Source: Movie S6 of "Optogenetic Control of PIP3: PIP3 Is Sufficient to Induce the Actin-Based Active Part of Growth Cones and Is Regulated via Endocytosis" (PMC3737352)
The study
The authors built a blue-light-operated PI3K photoswitch. Light brings a PI3K-binding domain, with the cell's own PI3K catalytic subunit, to the plasma membrane so that PIP3 is made there. They use it in cultured embryonic mouse hippocampal neurons to ask what PIP3 does locally.

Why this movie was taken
It examines F-actin during local use of the switch. One stage 2 neuron (several short neurites, no axon yet) expresses the photoswitch, AktPH-mVenus (a PIP3 reporter) and Lifeact-mCherry (an F-actin marker). Only Lifeact-mCherry is shown, in grey; brighter means more marker signal. Single panel, confocal, one image every 10 s, clock in min:s, 00:00 to 29:50. The red circle marks the area lit with a 405-nm laser (10% power, every 10 s; label "405nm"), starting at 0 min. The circle is moved to a second growth cone (neurite tip) at 15 min. No scale bar in the frames; lit areas in the study were 15–22.5 µm across.

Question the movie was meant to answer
Does local photoactivation affect F-actin signal and the shape or movement of neurite tips, and if so where and when, inside and outside the circle?

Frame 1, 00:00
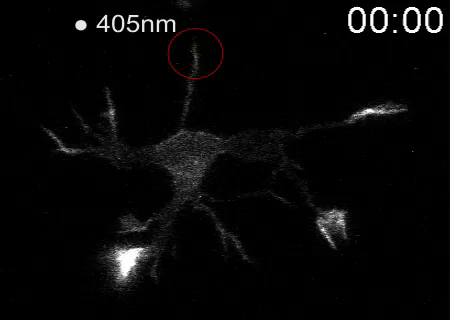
This stage 2 hippocampal neuron has not yet chosen an axon, so its several neurites are still rough equals, each able to extend or retract. In such neurons, growth cones do the exploring: actin polymerises at the leading edge into lamellipodial meshwork and filopodial bundles, while myosin-driven retrograde flow pulls it back. PIP3, made by PI3K at the plasma membrane, is known to recruit regulators that activate Rac and Cdc42, which drive branched actin assembly through WAVE and Arp2/3. The photoswitch now tests whether PIP3 made at one tip is enough to build actin there, and whether other tips respond.

At the start, F-actin is already unevenly shared. Two neurites on one side end in Lifeact-rich growth cones, one slender, the other fanned out with spiky, probably filopodial, bundles. The soma and shafts carry a dim, diffuse signal, probably largely unbound or G-actin-bound Lifeact. The targeted neurite is thin and faint, with no spread growth cone, so it begins quiescent and leaves room for a visible gain. The saturated patch below the soma could be a dense actin structure or a thick or neighbouring piece of cell; its brightness cannot be compared reliably. Illumination is only starting, so this serves as the baseline.

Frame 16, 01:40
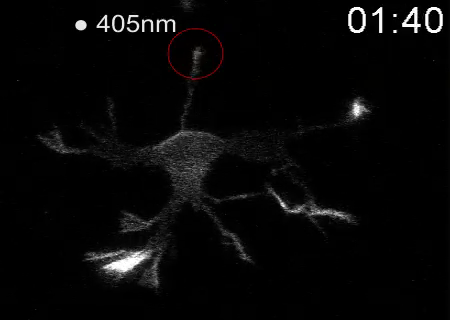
The neuron's unlit tips are doing most of the actin remodelling, while the illuminated tip pulls back a little before it gains anything. The fanned growth cone loses its broad veil within about 30 s and redistributes its F-actin into long, probably filopodial, bundles that swing sideways. The slender growth cone stays splayed for a minute, then pulls its leading part back into a compact bright knot by 01:40. Myosin-driven contraction could do this, concentrating existing filaments without net polymerisation. A left-hand neurite meanwhile opens a small fan. Such cycling is typical of stage 2 neurons, and with no pre-light record these changes cannot be credited to PIP3.

Inside the circle, the tip puts out a thin sideways protrusion at 00:50 and loses it by 01:00. Its end withdraws by roughly a fifth of the circle's width over the same frames and becomes blunt, thicker and brighter. Brightening while it shortens may simply pack the same F-actin more tightly, so it is not yet a sign of new assembly.

The saturated patch now resolves into spreading bundles, so it is probably an F-actin-rich growth cone rather than merely a thick piece of cell.

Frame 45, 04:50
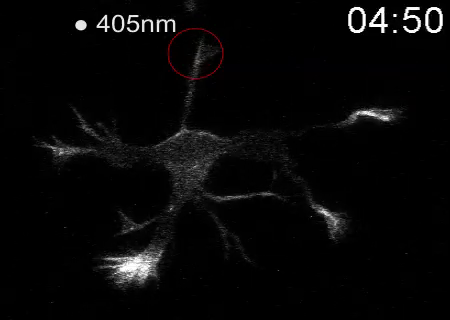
The lit tip is starting to behave like a small growth cone, which fits locally made PIP3 switching on Rac-driven branched actin assembly but does not yet prove it. From a blunt end it re-extends and bends by 02:10, puts out a short side spike, thickens into a spindle around 03:30–03:50, slims to a point by 04:30, then opens a faint, one-sided veil by 04:50. The veil itself is weak, probably a thin lamellipodial sheet, but the neurite's total Lifeact signal has climbed by more than half since 01:40, mostly inside the circle, while the soma's has not risen. This is the first gain that shape change alone does not easily explain.

The unlit tips keep cycling just as vigorously. The slender growth cone's knot reopens into a fan by 02:40, then gathers into a bundle and reaches outward by about half the circle's width, so the earlier compaction was a reversible pause. The fanned cone rebuilds its veil and narrows again, while the brightest growth cone condenses, then spreads radial bundles. The lit tip has therefore gained activity without obviously silencing the others.

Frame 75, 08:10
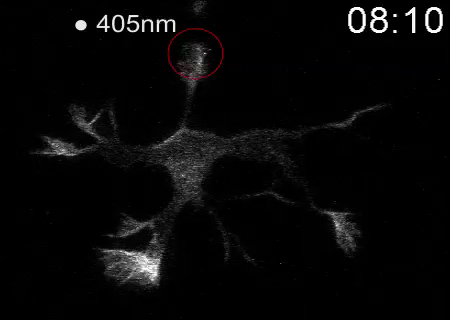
The illuminated neurite now builds a real growth cone, but first it sends its veil backward. From about 05:10 the one-sided veil slides toward the soma as the tip withdraws. It passes the circle's edge by 06:00, draws into a backward-pointing arm at 06:30–06:50 and spreads along the shaft at 07:00–07:10, covering nearly one circle width in two minutes (roughly 7–10 µm/min if the circle is 15–22.5 µm). The shaft thickening is therefore this veil arriving from the lit tip. It does not fit an ordinary actin wave, which mostly travels from soma to tip at 2–3 µm/min in hippocampal neurons (PMC5741660). A veil born in the light and carried off by retrograde flow fits better; in the study's Movie S7, lamellipodia made by lighting mid-neurite also move toward the soma.

A second, rounded fan then fills the tip by 07:40 and brightens along one side by 08:10. The neurite's total Lifeact has doubled since 04:50, as local PIP3 driving Rac and Arp2/3 would predict, with spreading rather than outgrowth.

Outside the circle, the slender growth cone bends, splits and thins into a long, dim process by 08:00. This could reflect competition, but other unlit tips argue against general suppression: the fanned cone repeatedly refans, left-hand tips reopen veils, and the brightest cone spreads its core.

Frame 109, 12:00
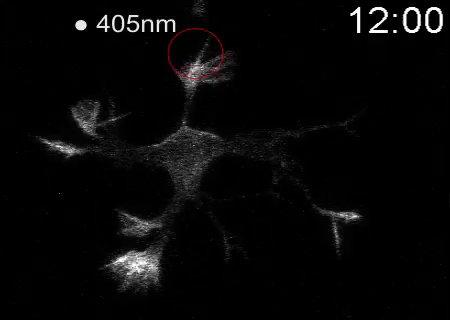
The lit neurite now sustains and enlarges its growth cone, as expected if local PIP3 keeps Rac-driven branched actin assembly running. Its fan stays open through most of the interval, spreads sideways past the circle's edge by 10:00, and gathers a dense Lifeact core near its base by 10:40. A straight, bright bundle, probably filopodial, forms by 11:20, then dims as ribbed veils splay to one side by 12:00. The neurite's total Lifeact doubles by about 11:00, then slips a little. It still gains width rather than length. Its F-actin drifts back toward the cone's base as it builds, so by 11:00 nearly half lies outside the light, on the soma side. Retrograde flow could carry filaments made under the light out of it, though PIP3 or its effectors may also spread. No bright structure is seen arriving from the soma, which makes an ordinary actin wave a poor explanation.

Unlit cones still cycle: the fanned cone collapses into one bundle by 08:50, then forks; an upper left-hand tip condenses into a rod at 10:40 and refans by 12:00. The slender neurite and other thin processes fade, hinting at competition for actin, though bleaching or focus drift could contribute.

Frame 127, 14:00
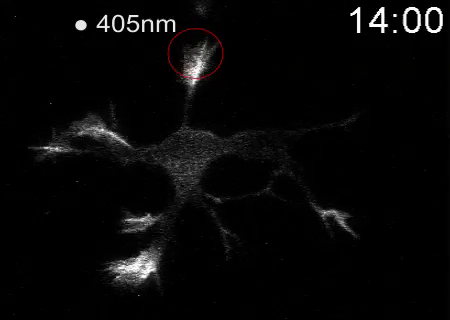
The lit neurite reorganises its growth cone and pulls its F-actin back under the light. The side veil that had strayed past the circle folds into one bright bundle by 12:40, swings backward at the neck, and is gone by 13:00, leaving two dense Lifeact spots at the cone's base and on the shaft. Retrograde flow and myosin contraction probably swept and compacted it. The cone then refills: a bright core forms by 13:20, becomes a straight rod by 13:40 and carries a fan by 14:00. Signal inside the circle nearly triples from 12:30, but the neurite's total rises only by about a quarter to a third while the part outside the light shrinks. Most of the brightening is therefore F-actin or bound Lifeact moving tipward, with some net gain, as sustained PIP3 would predict. The total is still its highest so far, and the neurite still has not clearly lengthened.

Unlit cones show similar cycles. The upper left cone condenses, refans, then settles into an arched bundle toward the soma. The slender neurite remains without a cone, but thin lower processes brighten again, so bleaching alone cannot explain their earlier fading.

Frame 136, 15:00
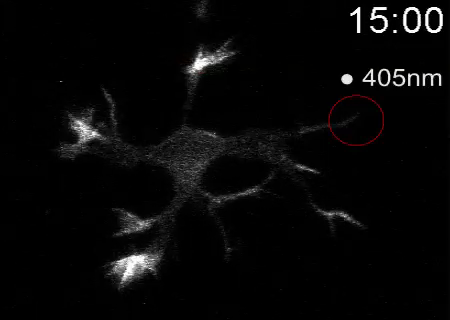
The switch now moves to the slender neurite, which gives a useful within-cell test. That neurite had a growth cone at the start but lost it while the first tip was lit, and it enters the light as a thin, dim process. Its shaft already brightens slightly by 14:50, before the circle moves, so a small later gain there could not be credited to local PIP3 alone.

The first neurite keeps its dense F-actin but narrows its fan into a single rod by 14:50, probably by bundling and contraction. By 15:00 it has a bright core with a spiky arm reaching sideways. The change between these adjacent frames could include a pause while the light was repositioned, so it is not yet a response to losing it.

Unlit regions remain active. Between the slender neurite and the lower right branch, the broad right-hand process sprouts a new short protrusion: it is a faint stub by 14:40 and dense with F-actin by 15:00, so it began before the light moved. The upper left cones draw their arched bundle into a bright core, and that side of the cell now carries more than three times its Lifeact at 02:00 without being lit. Large F-actin gains therefore do not require direct illumination.

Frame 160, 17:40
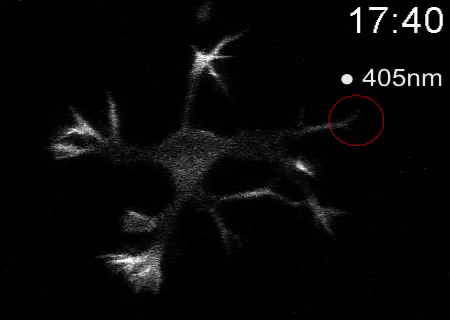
The newly lit slender neurite has not yet built a growth cone. Its shaft brightens modestly, mostly just outside the circle, and puts out a faint side process there by 17:10–17:40, while the lit tip stays thin and dim. That is not evidence against PIP3, because the first neurite also needed about 7 min of light before it made a stable fan.

The first neurite holds its F-actin without light: its total Lifeact stays near the peak while its architecture changes. It refans at 15:50, compacts by 16:20, then resolves into two arms and finally a bright core with several thin, probably filopodial, spikes. Loss of the veil need not mean loss of PIP3. This neurite alternated between fans and bundles under light too, and in the study's PIP3 movie (Movie S4), made in another neuron, the AktPH reporter stayed high for more than 10 min after the light left the first tip.

The new protrusion on the broad right-hand process keeps its dense F-actin core without light, and is far brighter than the lit tip. Other unlit cones still remodel: the upper left one gathers into a rod, then splits into separate bundles and veils, and the lower right branch draws in its tip and opens a small spiky cone.

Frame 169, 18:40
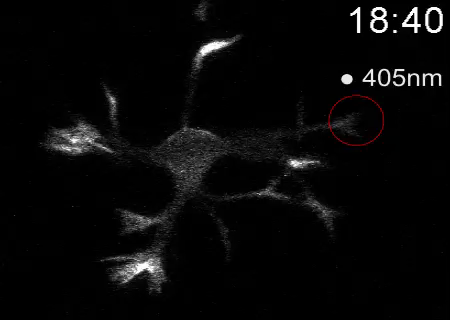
The lit slender neurite now starts to open a growth cone under the light, as expected if local PIP3 is switching on Rac-driven branched actin assembly. Its thin tip widens into a small triangle by 18:20 and a faint, splayed fan by 18:40, about 3.5 min after the light arrived. The shaft just behind dims as the tip fills, so existing filaments or Lifeact may have shifted forward rather than all being newly assembled. The fan is still weak, and this neurite also had a cone before it was ever lit.

The first neurite, without light, loses its spikes and condenses into a bent, very bright rod, but its total Lifeact falls by about a quarter by 18:40. At 18:00–18:10 F-actin spills from the cone's base and brightens the whole shaft within a frame or two, too fast for a soma-to-tip actin wave at 2–3 µm/min (PMC5741660). Contraction at the tip could do this, and the rod's brightness then reflects packing.

Unlit cones match or exceed the lit one. The new protrusion on the broad right-hand process thickens and stays several times brighter than the lit fan, and the upper left cone merges its bundles into one ragged meshwork, showing that such rearrangement needs no direct illumination.

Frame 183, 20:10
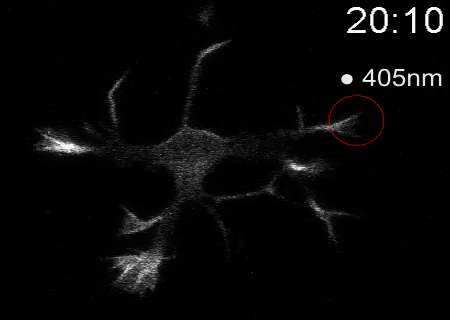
The two targeted neurites now move in opposite directions, as expected if local PIP3 supports growth-cone F-actin. The slender neurite, lit for about 5 min, keeps its fan open and sharpens it: a brighter bundle forms at its neck, at the edge of the light, by 20:00, and distinct ribs reach into the cone by 20:10. This is still modest, and part of the gain lies in the shaft just outside the circle.

The first neurite loses its F-actin-rich rod. Its core stays bright until about 19:20, but the total falls throughout and is down by about three quarters at 20:10, leaving a dim, slightly shorter tip. Disassembly now outpaces polymerisation. Falling PIP3 could cause that, but AktPH outlasted the light for much longer in another neuron (Movie S4), so the natural end of an actin pulse fits as well.

Unlit cones again vary. The new protrusion on the broad right-hand process stretches into a dense spindle by 19:20, gaining at least as much F-actin as the lit tip. The upper left cone compacts into a wedge, the lower right branch collapses from a fan into forked bundles at 20:00, and the brightest cone disperses its core into a ribbed veil. Loss of F-actin is therefore not specific to withdrawing light.

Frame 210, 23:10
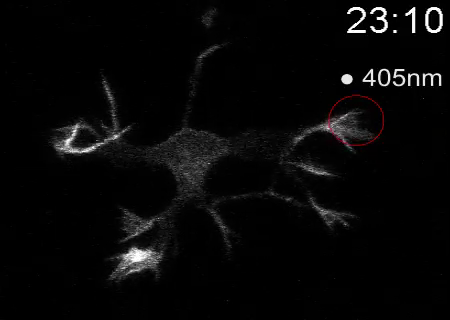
The slender neurite now builds a broad growth cone under the light, its clearest gain so far, about 8 min after illumination began. Its lit area carries roughly three times the Lifeact it had at 20:10, about what this cone had unlit at 02:30, and the tip has advanced by about a quarter of the circle's width. Local PIP3 driving Rac and Arp2/3 would predict this, but a neighbour joins in. The unlit protrusion swings up and meets the slender shaft just behind the light at 20:50–21:00. Shaft F-actin then spreads toward the soma, and by 21:30 a bright band curves from the lit tip down to the protrusion's base, which has lost its dense core. This backward spread speaks against a simple soma-to-tip wave. From 22:00 the band thins from the rear, the protrusion re-forms pointing outward, and a ribbed fan fills the lit tip by 23:10, with a spike reaching past the circle. F-actin may therefore shift tipward along the band, with PIP3 perhaps helping it spread.

The first neurite stays thin and dim without light, fitting lost PIP3 support, though other unlit cones remain active. The upper left cone compacts, then opens into looped bundles, and the brightest cone forms arched bands before condensing again, probably by retrograde flow and contraction.

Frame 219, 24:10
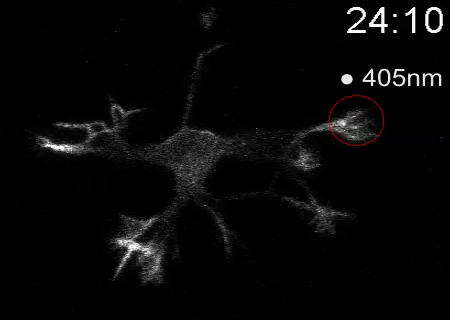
The slender neurite keeps its growth cone open about 9 min into illumination and packs more F-actin inside the light, as sustained local PIP3 would predict. The spike that had strayed past the circle is gone by 23:30, while bundles at the neck brighten and fork into the fan. By 24:10 the cone is a rounder, ribbed meshwork with a dense base, and it has gained little length. Retrograde flow gathering filaments toward the neck probably adds to any new assembly.

The unlit neighbouring cone meanwhile draws its pointed arm back into a small rounded tip by 23:30, and the shaft between them dims. That would fit actin shifting toward the lit cone, but also ordinary retraction.

Other unlit tips remodel at least as strongly. The upper left cone breaks its loop and pushes out a long, bright bundle, while its side process shortens and forks. The brightest cone opens its core into an arch with separate arms. The first neurite, unlit for 9 min, stays thin, with no rebound.

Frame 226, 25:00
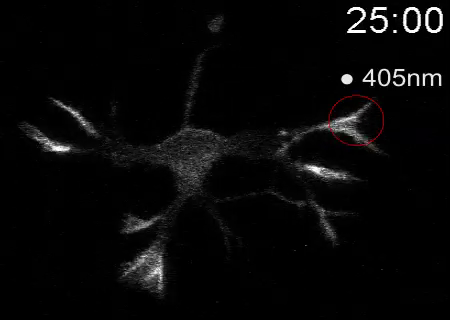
The lit slender neurite trades its broad fan for bundled F-actin without collapsing. One edge of the fan sharpens into a rib by 24:40 while the veil thins, and by 25:00 the cone is a two-armed fork reaching the circle's edge and beyond. Filament bundling and myosin contraction could do this even while PIP3 is still being made, so steady light does not hold the cone in a lamellipodial state.

The unlit neighbour gains more: it is a small, dim tip until 24:50, then a dense, outward-pointing spindle. Both cones being F-actin-rich together weakens my earlier idea that the lit cone drains its neighbour.

Other unlit cones also rearrange, the upper left one into two straight bundles and the brightest into two separate lobes. So many tips jump between 24:50 and 25:00, the largest change between neighbouring frames in the recording so far, that it probably paused, so these rates are unreliable. The first neurite still shows no rebuilt cone, and its bent end is fading and shortening.

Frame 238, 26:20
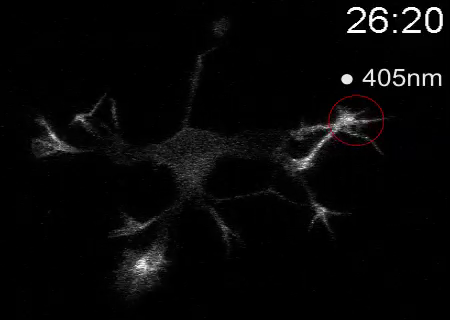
The lit slender neurite gathers its F-actin into a dense hub under the light, as ongoing local PIP3 would predict, but its neighbour's arrival complicates that reading. The forked cone thins one arm to a spike while the other thickens from 25:40. A bright core forms by 26:00, then sends out short, probably filopodial, spikes by 26:20. The whole cell, soma included, dims by about a fifth from 25:10, probably a focus or imaging change, so fading elsewhere is not by itself F-actin loss. The lit cone keeps its signal despite it.

The unlit neighbour swings its F-actin spindle toward the lit cone, nearing the light's edge by 25:50 and meeting the cone's base by 26:20. This repeats the contact at 21:00 and could reflect attraction, adhesion or chance. Overlap in projection does not show that the cytoplasm is joined, so my earlier suggestion of F-actin shifting between the cones needs caution; contact signalling is another possibility.

Unlit tips match this remodelling: the brightest cone condenses a core within a diffuse veil, and the lower right branch becomes a spiky star. The first neurite loses its bent end and retracts to a straight, shorter process, so its tip is withdrawing as well as lacking F-actin.

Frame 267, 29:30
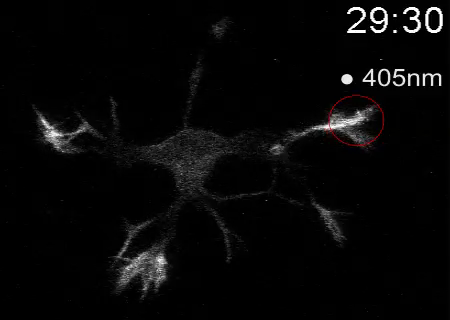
The lit slender neurite ends with its densest F-actin yet, but it apparently gains some of it by zippering together with its neighbour. The neighbour's spindle, touching the cone's base at 26:20, closes against the slender shaft from its outer end inward. By 28:00 the two look like one thick strand forked at its base, and by 29:30 like a single tapering shaft with a small ring there. Adhesion and contraction could do this, though projection cannot show whether the membranes fused. The strand's rear dims as the tip brightens, so F-actin probably also shifts outward.

Under the light, the cone opens from a hub into a broad fan by 28:00, forks by 29:00, then regains a veil around a bright bundle. Local PIP3 may sustain this repeated spreading through Rac and Arp2/3. The tip lies nearly half a circle width beyond its position when the light arrived, but it does not advance further in this interval.

Without light, the brightest cone still forms fingerlike bundles, while the first neurite remains coneless and is now shorter than when the movie began. Direct illumination is therefore not needed for actin remodelling. Whether PIP3 is needed cannot be judged, because the unlit tips' own PIP3 is not shown.

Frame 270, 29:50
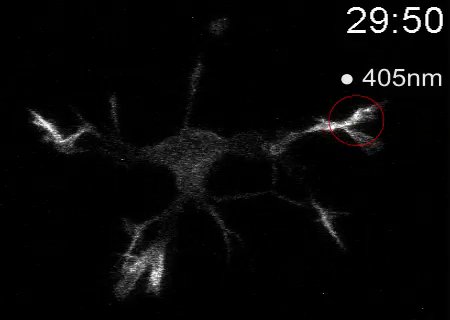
The lit slender neurite keeps its growth cone rich in F-actin but again reshapes it, splitting the filled fan into a fork. By 29:50 one arm is dense and ragged and sends a thin spike past the circle, while the other is a fainter veil crossing its edge. Small side spikes also appear on the neck, just outside the light. Bundling could convert the fan into arms while PIP3, through Rac, probably keeps adding branched actin.

Unlit cones reorganise just as fast: the upper left one straightens into a dense, sharply bent bundle, the brightest one merges its fingers into two lobes, and the lower right branch forks at 29:40, then narrows to one spike.

Across the movie, both lit tips gained F-actin gradually over several minutes. The first spread without lengthening, and since losing light it has lost its cone and retracted below its starting length. The second advanced its tip by nearly half the circle's width. That supports a local effect of PIP3, but with unlit cones gaining as much F-actin, a moving neighbour and no pre-light record, this single cell cannot prove it.

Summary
This stage 2 neuron keeps several competing neurites, each tip cycling between F-actin-rich growth cone and thin process. PIP3 made at a tip is known to recruit activators of Rac, which drives branched actin assembly, while myosin and retrograde flow bundle and compact the filaments. The first lit neurite began thin and dim and pulled back slightly. Its Lifeact then climbed steadily from about 02:30 to roughly eight times its starting level by 14:00. On the way it shed a veil toward the soma (05:10–07:10) and opened a stable fan by 07:40. After the light left at 15:00 it held its F-actin until about 18:00, lost most by 20:10, and then retracted below its starting length. The second, slender neurite lost its original cone by 08:00 while unlit, opened a weak fan under light by 18:40 and a broad one by 23:10, and advanced by nearly half the circle's width. A neighbouring protrusion, which budded just before the light moved, met it at 21:00, returned by 26:20 and merged visually by 29:30. Unlit cones remodelled throughout.

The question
The movie answers partly. Both lit tips gained F-actin and spread, gradually over minutes (00:00 against 07:40 and 14:00; 15:00 against 18:40, 23:10 and 29:30). The first lost its F-actin 3–5 min after the light moved (18:00 against 20:10), then shortened (20:10 against 29:30). This order supports a local effect on F-actin and tip shape, with little outgrowth in the first and modest advance in the second. Outside the circle, cones fanned, bundled and collapsed without consistent response to the light. The unlit upper left cones gained about fourfold from 02:00 to 18:00, and the new protrusion outgained the lit tip at first, so spontaneous gains can be as large. In the study's PIP3 movie (Movie S4), a tip flat for 5 min before light gained AktPH within 1–2 min of it, which supports the mechanism in another cell. Here causation remains unproven: there is no pre-light period or light-only control, PIP3 is not shown, and a neighbour contributed.

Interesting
First, F-actin outlasts the light by about 3 min, then falls within about 2 min. In Movie S4, AktPH stayed high for more than 10 min after the light moved, so falling PIP3 may not be what ends this cone; an actin pulse may have run its course. The delay is clear; its cause is uncertain. Imaging AktPH and Lifeact together through repeated light-off steps, with and without PTEN inhibition, would separate these.

Second, the unlit neighbour touches the lit neurite's shaft at 21:00, returns by 26:20 and seems to zipper along it by 29:30. This could be adhesion and contraction, or attraction to the lit cone. The apparent merging is clear, but membrane fusion is not. Membrane labelling in three dimensions and photobleaching of cytosolic mVenus would test continuity; repeated trials would test attraction.

Third, veils leave the light toward the soma. The first lit tip's veil runs down the shaft from 05:10 to 07:10, and the slender shaft's F-actin spreads back at 21:00–22:00, both before the larger fan. Ordinary actin waves mostly travel outward at 2–3 µm/min (PMC5741660); these run the other way, as in Movie S7, where light on a neurite's middle sends lamellipodia toward the soma. The first direction is clear, the second less so because the neighbour overlaps. Kymographs with a PI3K-binding-deficient switch would test whether PIP3 launches them.

